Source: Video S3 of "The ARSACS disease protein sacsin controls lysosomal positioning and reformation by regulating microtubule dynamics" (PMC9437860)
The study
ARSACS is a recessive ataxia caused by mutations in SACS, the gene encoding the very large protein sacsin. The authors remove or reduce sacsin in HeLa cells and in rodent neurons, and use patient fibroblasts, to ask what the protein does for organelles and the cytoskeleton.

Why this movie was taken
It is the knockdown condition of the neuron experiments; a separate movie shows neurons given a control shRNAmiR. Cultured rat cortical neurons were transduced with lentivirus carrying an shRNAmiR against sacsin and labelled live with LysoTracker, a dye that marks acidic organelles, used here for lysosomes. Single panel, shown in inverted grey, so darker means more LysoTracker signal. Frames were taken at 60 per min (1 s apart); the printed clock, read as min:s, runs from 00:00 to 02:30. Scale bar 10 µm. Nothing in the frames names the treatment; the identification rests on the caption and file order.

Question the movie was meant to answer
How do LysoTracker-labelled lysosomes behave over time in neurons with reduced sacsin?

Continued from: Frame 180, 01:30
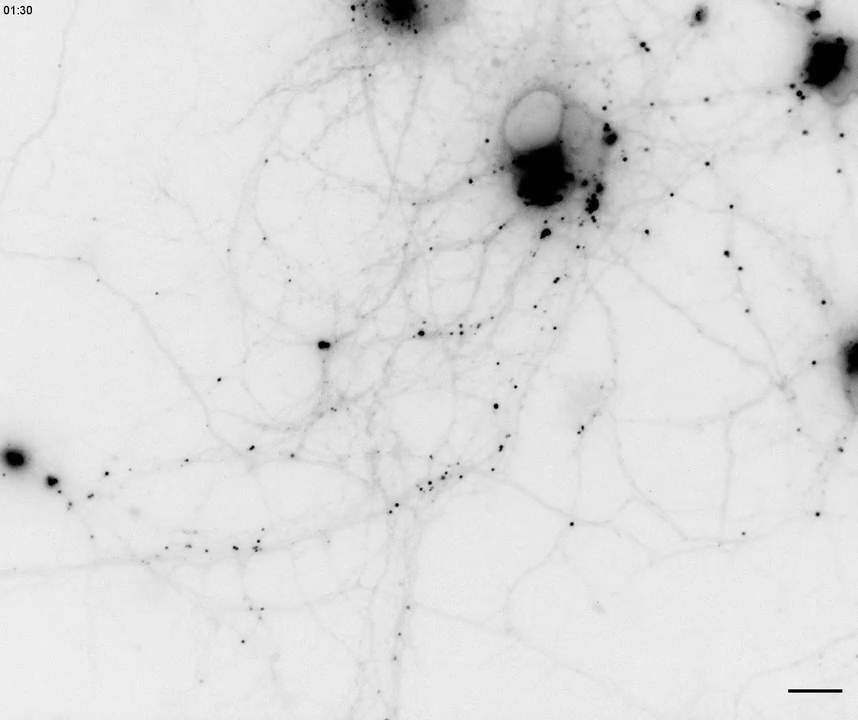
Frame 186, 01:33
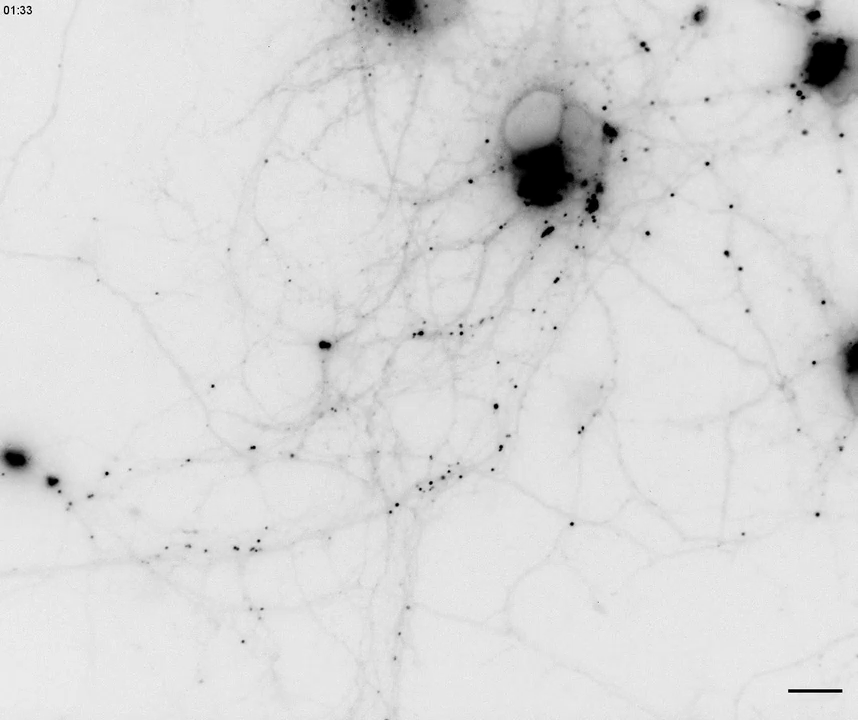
The acidic organelles mostly stay parked, but loosely associated groups keep rearranging. In the row midway out, the fainter LysoTracker punctum reappears on the outward side of the compact body at 01:32, only seconds after the two signals merged. They had therefore probably overlapped or briefly docked without fully fusing. The opposite happens beside the second nucleus: the larger body shifts by a little over 1 µm, and by 01:32 it and its smaller neighbours have closed into one compact cluster.

The cluster just below the central soma stays compact until 01:31, then lengthens obliquely along its process with little net displacement, as though motors again pull on one end while the other resists.

An isolated punctum in the sparse network, probably the shuttler, edges slightly less than 1 µm toward the central soma, then reverses and covers about 2.5 µm in two seconds. Such a quick switch again fits opposing motors. Local motility persists, with little net transport.

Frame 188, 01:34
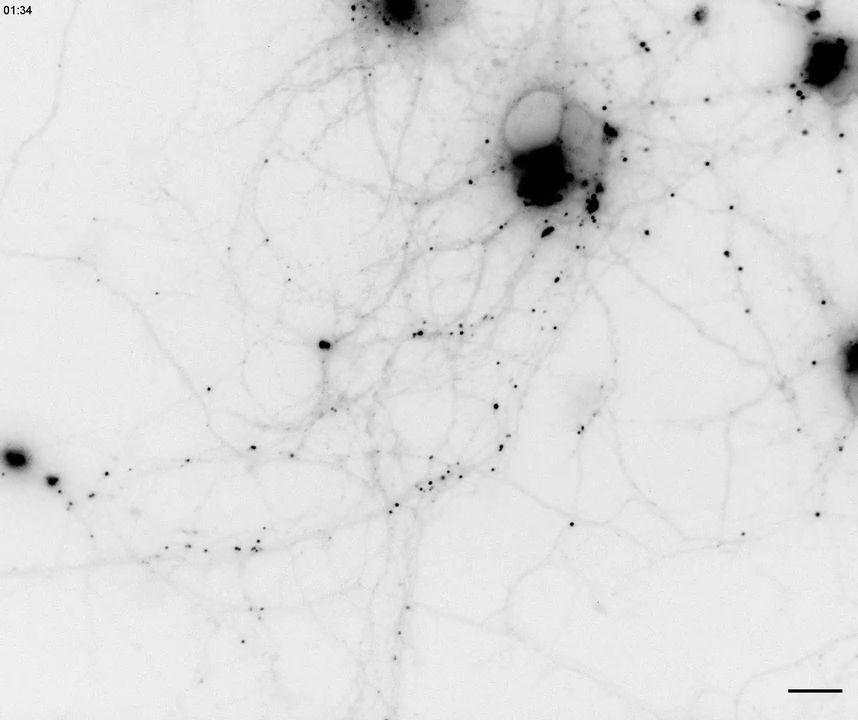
The acidic organelles almost all stay parked over this second, so the neurons show no new long-range transport. The clearest mover is an isolated LysoTracker punctum in the sparse network, probably the shuttler, which goes slightly less than 1 µm farther from the central soma. It is likely continuing the run that followed its last reversal. A speed near 1 µm/s is compatible with a motor still engaged, though one step this short proves little.

The cluster just below the soma keeps its oblique, elongated shape and its position, so any pull on its ends is balanced or paused for now. Farther along that side, a faint spot lies about 1–1.5 µm from an elongated body, perhaps a small member drawn away, although a focus change could also reveal it. The rows farther out shift too little to count as transport. A quiet second like this fits intermittent motility and does not point to an effect of sacsin loss.

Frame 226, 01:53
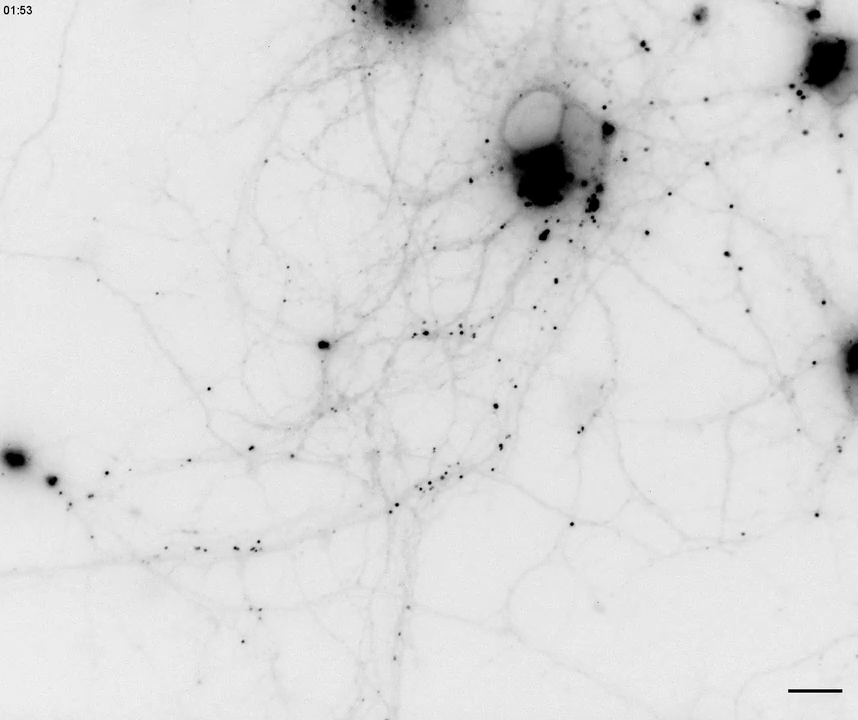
Long-range delivery resumes: the LysoTracker punctum on the lower bundle, parked for over ten seconds, sets off at 01:43 and covers about 18 µm in six seconds, near 3 µm/s, toward the central soma's side before slowing. A long pause was therefore not capture. Motors probably re-engaged at full strength, with no effective opposition.

Two puncta on the branching neurite meet. One runs 8–9 µm along it from about 01:38, overlaps its parked partner at 01:48, and two puncta then separate in opposite directions. Whether they passed, rebounded or exchanged material cannot be seen. Near the central soma, the punctum that ran in at the start leaves its long stop at about 01:41 and edges 1.5 µm nearer the cluster.

In the row midway out, the compact body moves a little over 1 µm toward the central soma by about 01:45, then slips back, leaving and regaining faint companions, which fits loose docking rather than fusion. The cluster just below the soma rounds up by about 01:40 and later elongates slightly. The elongated spot farther along briefly resolves into two near 01:37. Most others stay parked, and the control must show whether sacsin loss alters this pattern.

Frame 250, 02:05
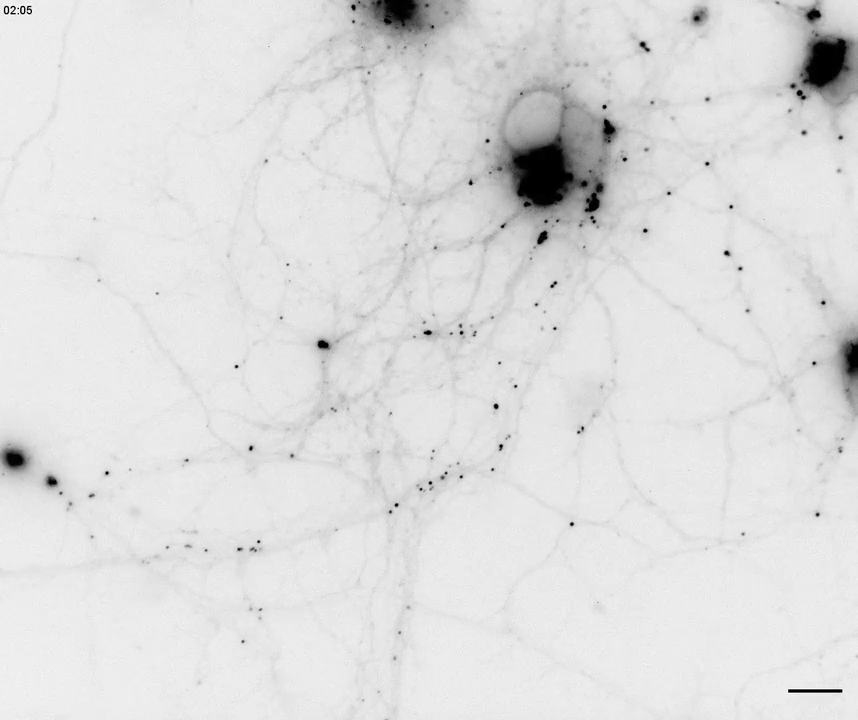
Several acidic organelles are under way at once. The long-distance traveller advances about 18 µm more, turning up a neurite that leads toward the row midway out, at about 1.5 µm/s with short pauses. The isolated punctum in the sparse network, probably the shuttler, slips back about 2 µm by 01:57, hesitates, then travels roughly 8 µm toward the central soma's side of the field before stopping at about 02:03. Its fastest stretch, over 2 µm/s between 01:59 and 02:01, fits a motor team briefly pulling without effective opposition. Motors and tracks thus support sustained transport in this depleted culture, although the neurites' polarity and parent cells are unknown.

The LysoTracker punctum that ran in at the start completes its approach in small steps and touches the cluster just below the central soma by 02:04; by 02:05 the two signals overlap. This is delivery to a pre-existing group of organelles, though overlap cannot show fusion.

The elongated spot farther along resolves into two by 01:59, and they stay about 1 µm apart, so it was probably a loose pair. Most others stay parked, which is uninterpretable without the control.

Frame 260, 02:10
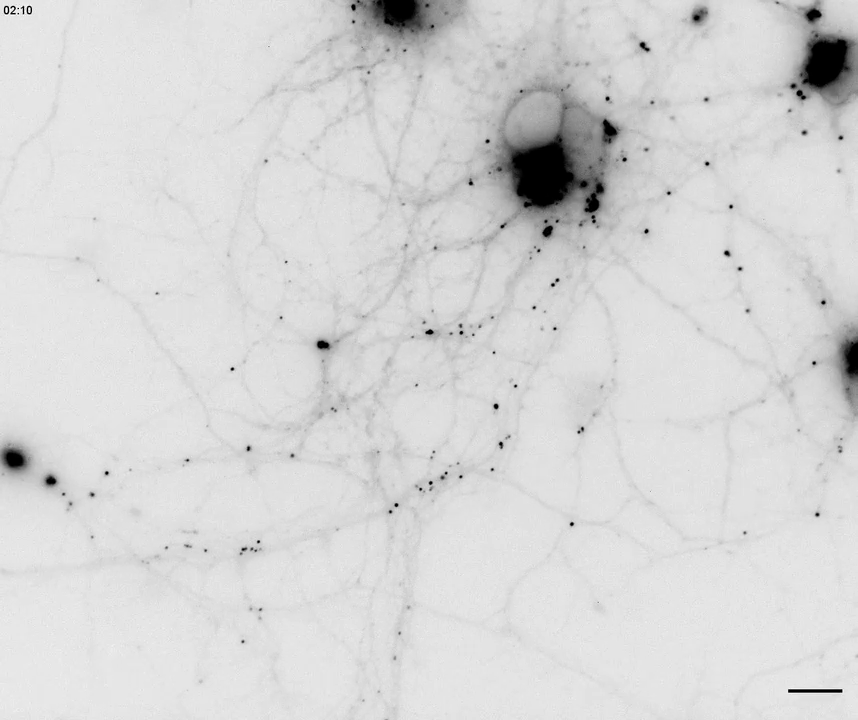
The organelle cluster just below the central soma gains ground and sheds a member. It moves about 1.5 µm toward the cell body, mostly between 02:06 and 02:08, and shortens so its rear catches up with its front. As it does so, a LysoTracker punctum about as large as the one that had just joined it separates from its outer end at 02:08 and moves 2–3 µm away from the soma by 02:10. The newcomer may have passed through, or the cluster may have released another member; either way the group exchanges organelles with the neurite, and opposite motors act on it within seconds.

The long-distance traveller covers a further 7–8 µm toward the row midway out, steadily at about 1.5 µm/s. Sustained runs and local stalling therefore coexist in this culture.

Beside the second nucleus, a small punctum stays still and then jumps about 1.5 µm away from the perinuclear mass around 02:08. In the row midway out, faint companions are visible again on the outer side of the compact body, so their latest merger was also overlap or brief docking. The loose pair nearer the soma stays separate. Most others remain parked, and the control is still needed to judge sacsin's effect.

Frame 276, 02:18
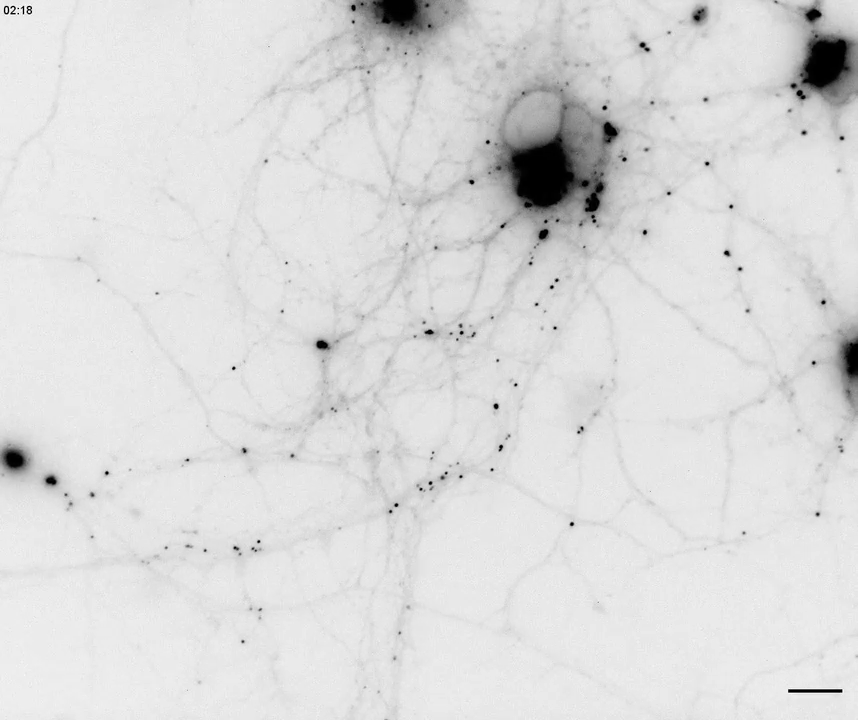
Directed transport continues alongside stop-and-go movement. The long-distance traveller makes about 11 µm in this interval, most of it by 02:15, and arrives at the row midway out, where its signal mixes with the parked members. The punctum that left the cluster just below the central soma moves another 2–3 µm outward by 02:13 and then parks beside faint puncta on the process, about 5 µm from where it separated. Its run is short and ends among stationary organelles, as expected if they share a docking site or a microtubule end, though chance is possible.

The cluster itself gives back slightly less than 1 µm of its recent inward gain by 02:14. It then holds, compact, as if its pull has balanced or its leading members have docked. In the chain beyond it, the close LysoTracker pair spreads slightly late in the interval.

Beside the second nucleus, the small punctum that jumped outward at 02:08 moves back by nearly 2 µm, about half of it by 02:12 and the rest by 02:17, so that step has been reversed. Progressive runs and opposite short steps among parked neighbours fit locally controlled motors, but neither alone can be attributed to sacsin depletion.

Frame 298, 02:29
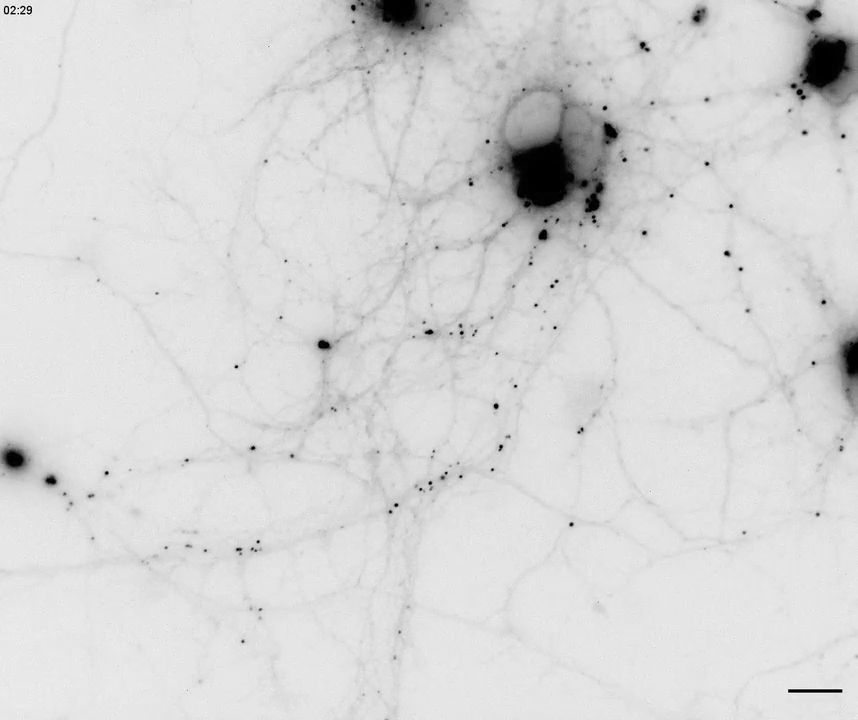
An acidic organelle leaves the soma-facing end of the row midway out at about 02:22 and runs up the process toward the cluster below the central soma, covering about 11 µm by 02:29. It is probably the long-distance traveller that entered the row seconds earlier, although a row member could have left in its place. It passes the row's parked puncta, which stay where they were, so crowding has not closed the track. A run toward the soma would be dynein-driven in an axon; in a dendrite either motor could do it.

Most other organelles make only brief local steps. In the chain beyond the cluster, the close LysoTracker pair closes by 02:20, opens again by 02:23 and closes around 02:25 before reopening, so the members may be loosely tethered or may simply jostle along the same track. A small punctum below the chain steps about 1.5 µm toward the soma by 02:20 and then holds, as expected of a short motor run followed by docking or stalling. The cluster stays compact and in place. Sacsin-depleted neurons thus retain intermittent, bidirectional motility with some long runs; whether its extent is reduced requires quantitative comparison with the control.

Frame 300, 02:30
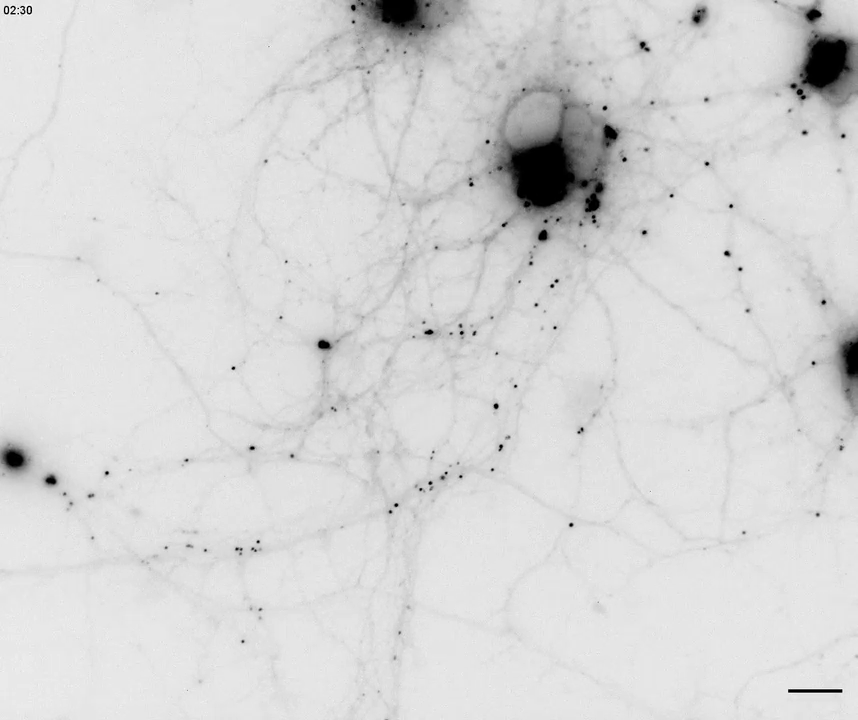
The sacsin-depleted neurons end the recording with most acidic organelles parked and one still in transit. The clearest mover is a small LysoTracker punctum on the process beside the chain below the central soma, which shifts about 1.4 µm toward the cell body in this second. It is the organelle that left the row midway out shortly before, so this is the latest step of a long inward run rather than an isolated one. Its neighbours and the compact cluster hold their positions, so the neurite itself has not slid. An isolated punctum in the sparse network, probably the shuttler, moves slightly over 0.5 µm the other way, too little to call a run.

The perinuclear mass and most neurite puncta keep their signal, so there is no sign of general loss of acidity. Across the movie, motors still move organelles in both directions, mostly in brief bouts but with several runs of tens of micrometres. Whether sacsin loss changes their speed, pausing or mobile fraction can be judged only against the control shRNAmiR movie, across many neurons.

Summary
Neurons move acidic organelles between neurites and the degradative hub of the soma using kinesin and dynein, with many organelles pausing between runs. In these sacsin-depleted neurons (identified by caption), LysoTracker marks a dense, unresolved perinuclear pool and sparse neurite puncta, most of which stay parked from 00:00 to 02:30. A minority travel far. One punctum runs about 10 µm toward the central soma by 00:09 and reaches the cluster below it at 02:04. One leaves the central somata at 00:43 and exits the field by about 01:02, over 30 µm away. Another moves outward about 25 µm along a curved neurite by 01:25. A fourth travels roughly 100 µm toward the central soma from 01:07 to 02:30, if it is the same organelle after crossing a crowded row. An isolated punctum shuttles along one path, with an 8 µm run between 01:57 and 02:03. The cluster below the soma stretches, reverses and compacts, yet finishes within 1 µm of its start. Small groups merge and separate, probably by overlap or brief docking. Retained signal gives no sign of general acidity loss; the 00:36 darkening is an exposure or display change.

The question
The movie answers it partly. About 70% of the neurite positions occupied at 00:00 have an organelle within 1 µm at 02:30 (about 5% expected by chance), and about two thirds of puncta hold their place through any 30 s. The rest make reversing bouts or long runs, often at 1–3 µm/s, in both directions. Motors and tracks therefore still work. In the control shRNAmiR movie the parked share is about the same (67–71%, against 66–69% here), and long runs occur too, whereas the same measure in the JIP3 knockdown movie gives 80–82%. JIP3 is known to link lysosomes to dynein (PMC3585007), so the measure can detect strong stalling. This comparison shows no gross arrest with reduced sacsin, but it covers one field per condition. Smaller changes in speed, direction or run frequency need confirmed knockdown and kymographs from many neurons. Unknown neurite polarity and crowded somata also limit the reading.

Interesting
1. The 100 µm traveller passes parked organelles on the same bundle and in the row midway out, so parking may belong to the organelle or its anchor rather than to a blocked track. Confidence is moderate, lower across the row. Photoactivating single lysosomes while imaging microtubules would test this, and sacsin rescue would test dependence.

2. The shuttler returns at least six times to within about 0.5 µm of the same outer stop, and turns or rests 8–9 µm away at its inner end. A microtubule end or docking site could set such limits. Confidence is moderate, since its identity is inferred. Co-imaging EB3 and ER contacts would test it.

3. The cluster below the soma receives a punctum at 02:04, and a similar one leaves its far end at 02:08. The organelle may have passed through, or the cluster may have exchanged members. Confidence is high for arrival and departure, low for identity. Two-colour photoconversion would distinguish these; acute dynein or kinesin-1 inhibition should show which motors act.

